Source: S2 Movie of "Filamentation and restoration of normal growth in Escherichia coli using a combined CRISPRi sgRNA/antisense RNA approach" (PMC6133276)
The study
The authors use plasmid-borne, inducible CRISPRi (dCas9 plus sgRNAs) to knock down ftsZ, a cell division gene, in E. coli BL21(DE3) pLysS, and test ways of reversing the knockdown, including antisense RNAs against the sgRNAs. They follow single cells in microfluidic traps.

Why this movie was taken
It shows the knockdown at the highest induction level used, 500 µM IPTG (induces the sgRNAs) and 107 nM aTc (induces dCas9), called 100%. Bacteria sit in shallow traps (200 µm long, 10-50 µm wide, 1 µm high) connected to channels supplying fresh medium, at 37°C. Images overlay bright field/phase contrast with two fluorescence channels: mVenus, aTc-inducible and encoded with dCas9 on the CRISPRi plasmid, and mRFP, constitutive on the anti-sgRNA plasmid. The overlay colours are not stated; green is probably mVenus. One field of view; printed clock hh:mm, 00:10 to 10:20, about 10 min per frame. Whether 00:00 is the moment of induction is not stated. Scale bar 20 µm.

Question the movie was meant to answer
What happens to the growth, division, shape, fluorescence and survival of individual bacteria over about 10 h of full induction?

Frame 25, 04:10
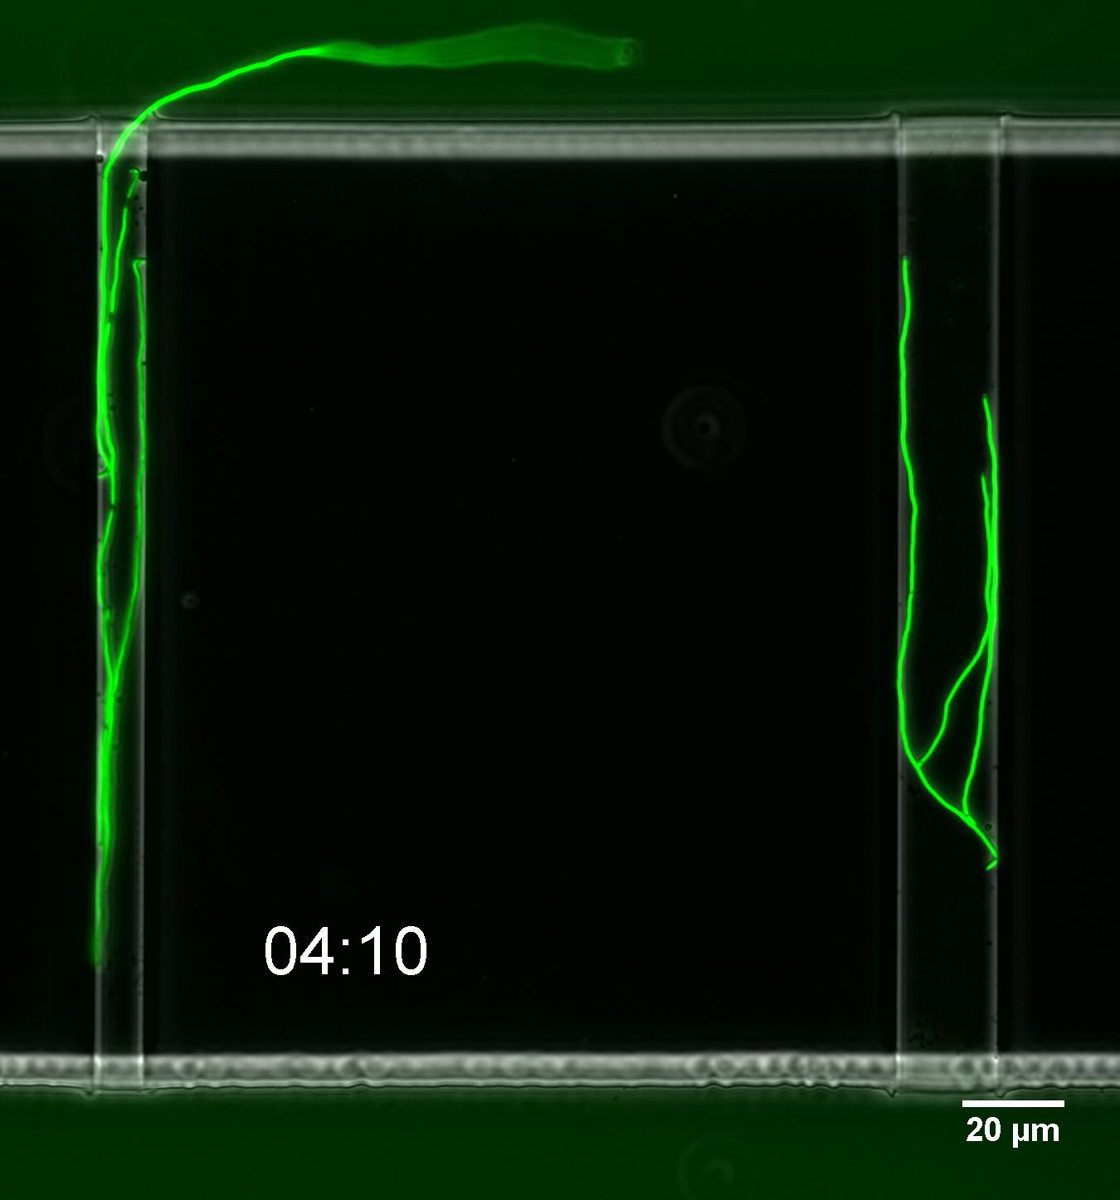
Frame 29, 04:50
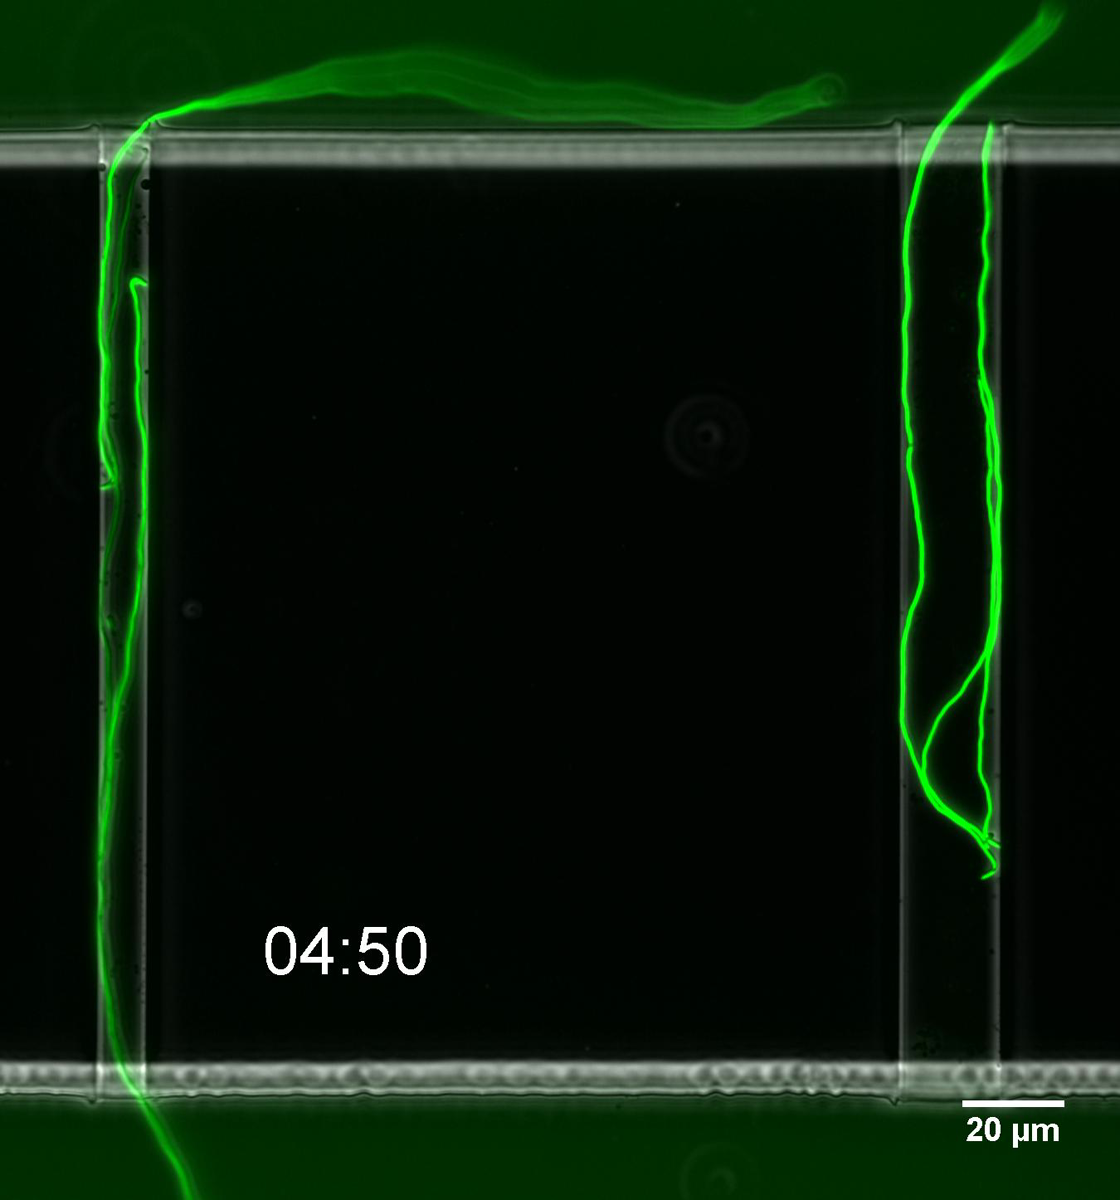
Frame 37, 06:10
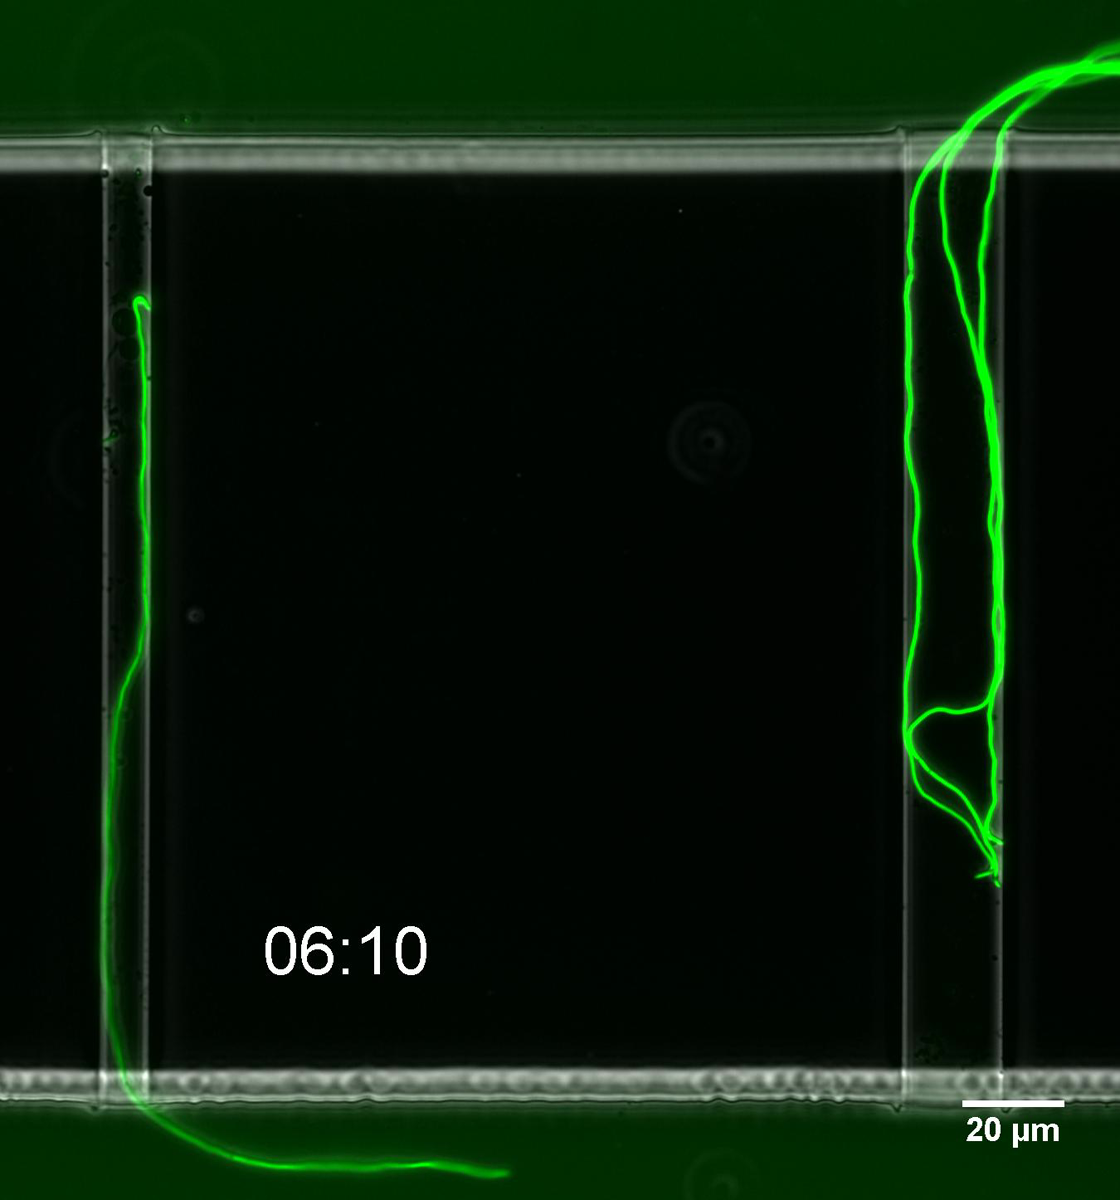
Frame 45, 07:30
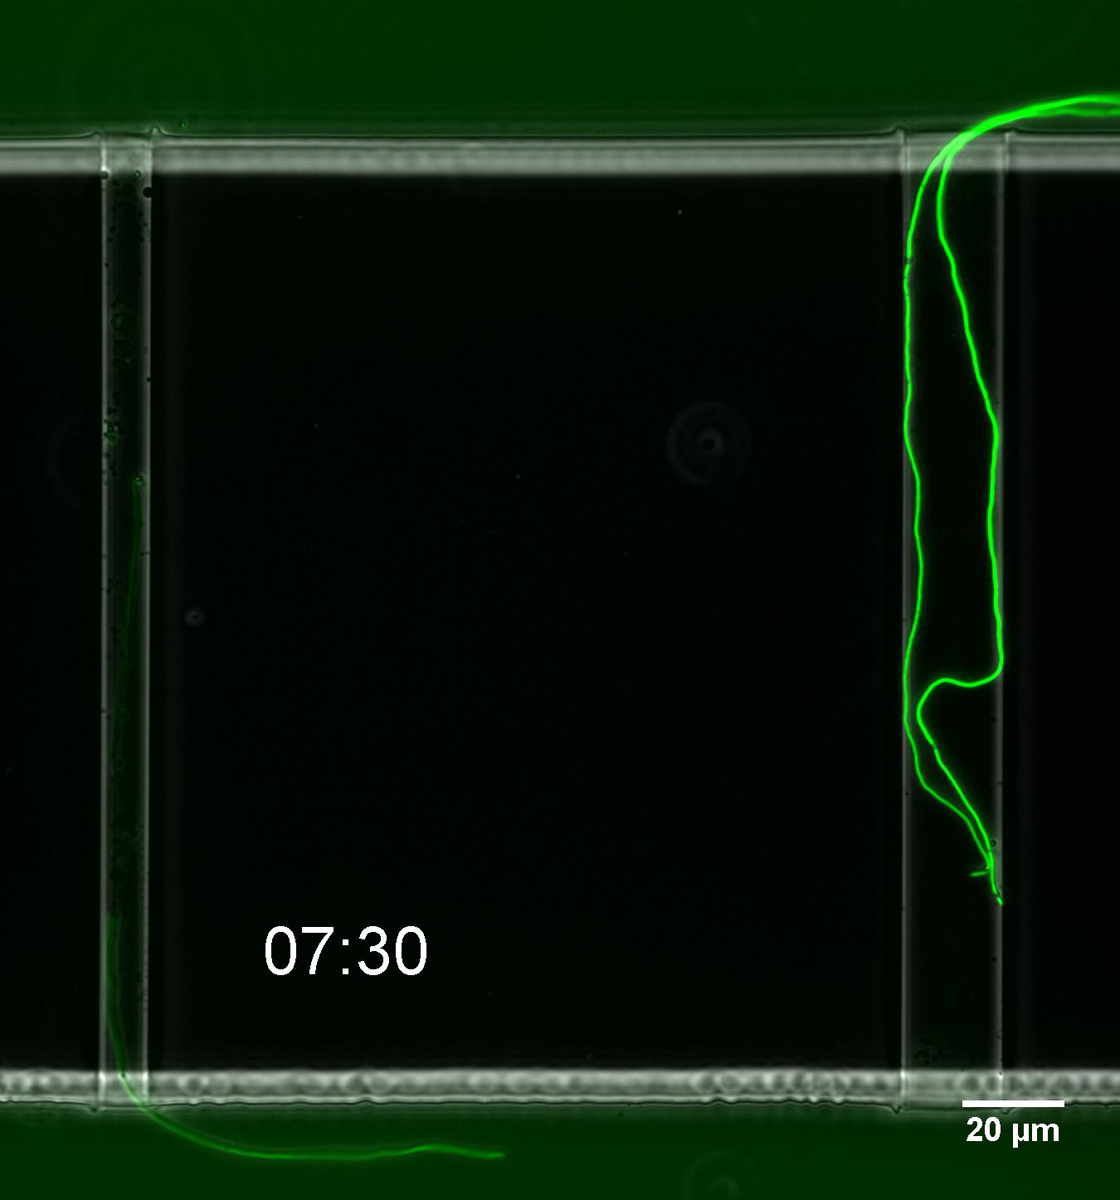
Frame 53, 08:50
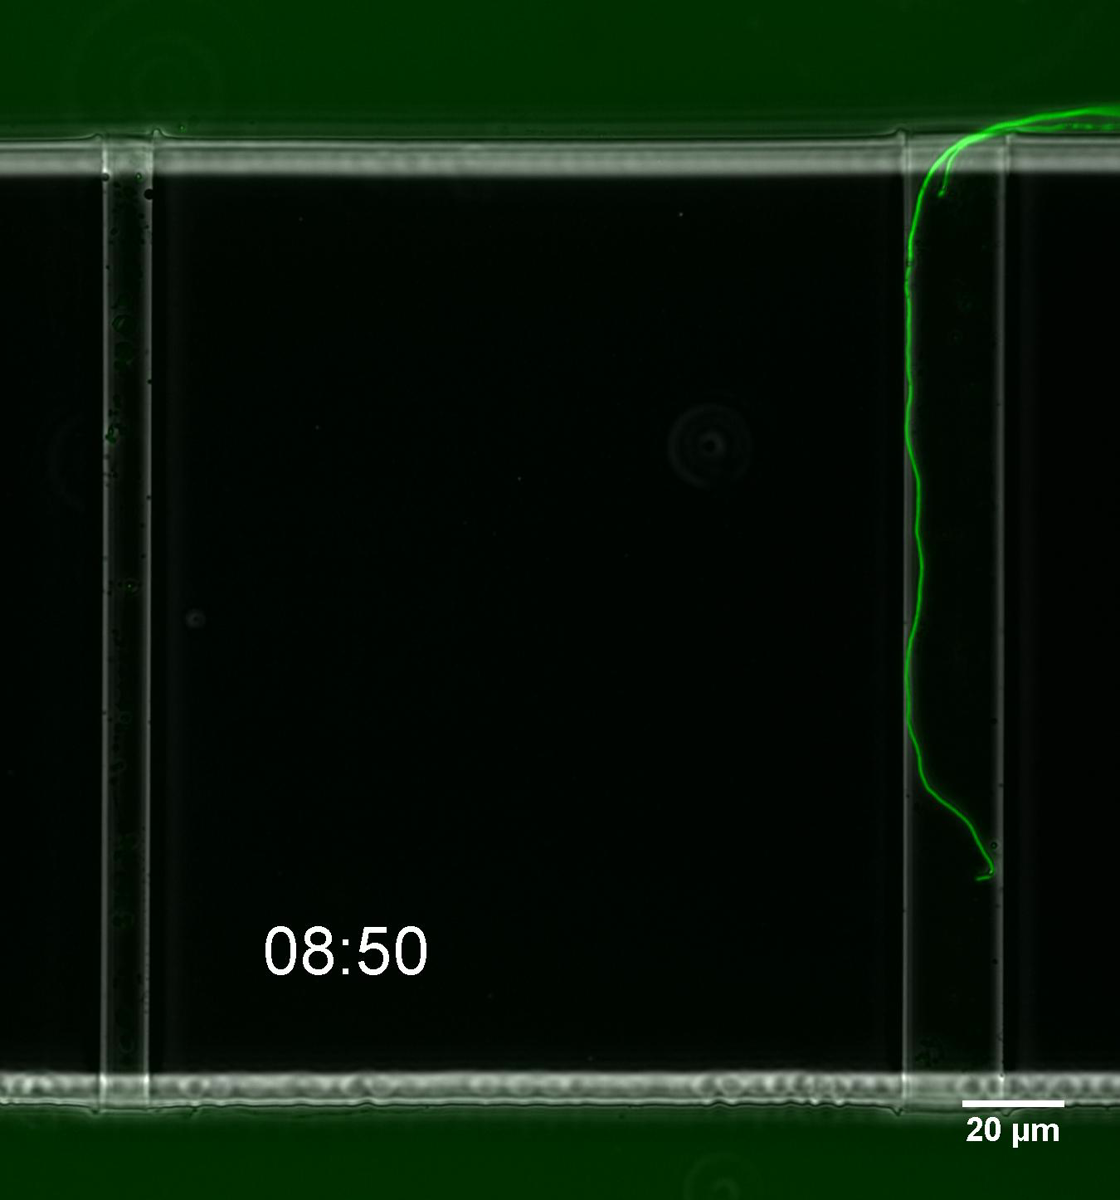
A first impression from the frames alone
A persistent notch acts as a barrier: the two sides differ in brightness and lyse at different times. Frames: a narrow notch first appears near the filament's middle at about 04:00 and moves outward with growth. From about 07:00 it carries a step in probable mVenus, brighter on the outer side. At 09:30 the outer part is lost while the inner part keeps its shape up to the notch. Inference: a septum closed there without daughter separation, so the 'single' filament was at least two compartments. That would mean the knockdown, even at full induction, can fail at cell separation or late constriction and does not only block ring formation. A partial septum begun before FtsZ ran out would also stay near the middle if both halves lengthened equally, so the notch may date from the last division attempt.

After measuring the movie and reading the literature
One bacterial filament was split into sealed parts
In one bacterium whose cell division was being switched off, a pinch at mid-length came to separate two parts that stayed joined, differed in brightness and burst at different times.

When FtsZ is knocked down, E. coli should grow as one undivided tube. Was the best-resolved filament here really one cell? The tests that would settle it, bleaching across the pinch or a membrane label, cannot be run on this movie, so what follows concerns one filament and leaves the mechanism untested.

A pinch at the filament's middle becomes clear at 04:00, at 0.50-0.52 of its length, rides outward with growth, and stops near 06:30. In all seven frames from 08:20 to 09:20, when the display is no longer saturated, the outer side is 1.22-1.30 times brighter than the inner side; two control positions give 0.98-1.08. The reader dated the step to 07:00, which is over an hour too early. Earlier ratios, including some of 0.86-0.89, are saturated and unusable.

The stronger test is loss. Between 09:20 and 09:30 the outer part falls from 93 to 3, leaving a dark ghost, while inner segments lose 3-16%, against about 7% usual fading. A small extra loss next to the pinch cannot be excluded. Another filament lost everything in one interval, 77 to 1.5, showing what an open tube does.

Ten minutes later most of the inner part empties, except a ~24 µm piece next to the pinch. Its far end matches a weak dip present since about 07:00, and a phase ring marks it. But this piece dropped from 47 to 29 at the same time, so a second seal is only possible.

Two parts closed off from each other yet joined is therefore the best reading, about 85%. The barrier's identity is inferred. Attached but fully divided cells would look nearly the same. The first reader's claim that the knockdown fails at cell separation is not shown: division unfinished when growth stopped fits equally well. Nor can the pinch be dated before 04:00.

Generality is weak. Of four filaments scored, one shows the full pattern, two are lost in part but with no earlier pinch and with their retained pieces dimming by about half, and one is lost whole. None of three other movies shows the pattern; in S4 filaments vanish whole.

The paper reports residual division, cites stalled constrictions, and uses this movie only to say all bacteria burst. Figs 3-5 and S7 do not show compartments; several supplements were not opened. FtsZ-depleted filaments were called nonseptated (PMC5061873), while septated unseparated chains are known from separation mutants (abstracts). This is a single new case of a known kind.

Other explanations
Rivals overlap, so percentages do not sum to 100.
1) Relic of the last division attempt before FtsZ ran out. For: position 0.50-0.52 would persist if both halves grew equally. Against: no dip above noise before f24, though saturation could hide a shallow one. About 25% for the origin of the notch; compatible with later closure.
2) Two fully divided cells still attached end to end. For: optically almost the same, and the paper says some cells still divide at this induction. Against: they stay aligned for 5.5 h while being pushed along the trap. About 15-20%; not separable here.
3) Open filament that tore at the notch and resealed at lysis. For: in the two other partly lost filaments, and in the surviving piece at f58, the retained part dimmed by 38-50% in the same interval, as a leak before sealing would give. Against, at the main notch: the step precedes loss by over an hour and the inner side lost only 3-16%. About 8% at the main notch; about 50% for the second boundary.
4) Kink, focus or illumination artefact. For: the outer part leaves the trap further up. Against: step lies ~90 px inside the mouth, controls are flat, and loss stops there. About 3%.
5) Jammed cytoplasm in a dying cell. For: all fluorescence is fading. Against: does not explain a step only at the pinch. About 4%.

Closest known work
Nearest opened: PMC5061873 (opened in passages): FtsZ-depleted E. coli grow as long nonseptated filaments, no rings below ~20% FtsZ, more propidium iodide entry. Same: depletion and membrane failure. Differs: no sealed compartments or piecewise lysis in the passages read. What is left as new: one filament under FtsZ knockdown that was closed at mid-length, stayed joined, and emptied part by part.
PMC6133276 (source, opened in passages): residual division and stalled constrictions in general; no compartments.
PMC9233674 (opened in passages): uropathogenic E. coli filaments that grow or suddenly lyse, dividing at half and quarter positions on reversal. Differs: no FtsZ knockdown; no part-filament lysis in the passages read.
PMC5533458, PMC12440217, PMC10964502 (abstracts only): amidases and daughter separation; E. coli without amidases grows as chains of attached daughters. Same: septated, not separated. Differs: cause.
PMC3182251 (abstract only): GFP diffusion, used for the estimate.

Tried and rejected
Tracing the notch back to 00:10: dips before f24 are within noise and the green channel saturates. Brightness ratios before f42: saturated; they even run the other way (0.86-0.89) in frames 35-38. Linking the partial losses of two other filaments to earlier notches: no distinctive earlier dip, retraction makes positions uncertain, and the retained parts dim by about half at once. Counting fluorescence gaps as septa: gaps in a narrow-trap filament (f25-26) close by f27 and precede dimming at f29, and the f56 gap closes by f57, so they may be pre-lysis shrinkage. mRFP as a second marker: red is low and equals blue. My earlier firm claim of at least three compartments: narrowed, because the piece surviving at f58 lost 38% as its neighbour emptied.

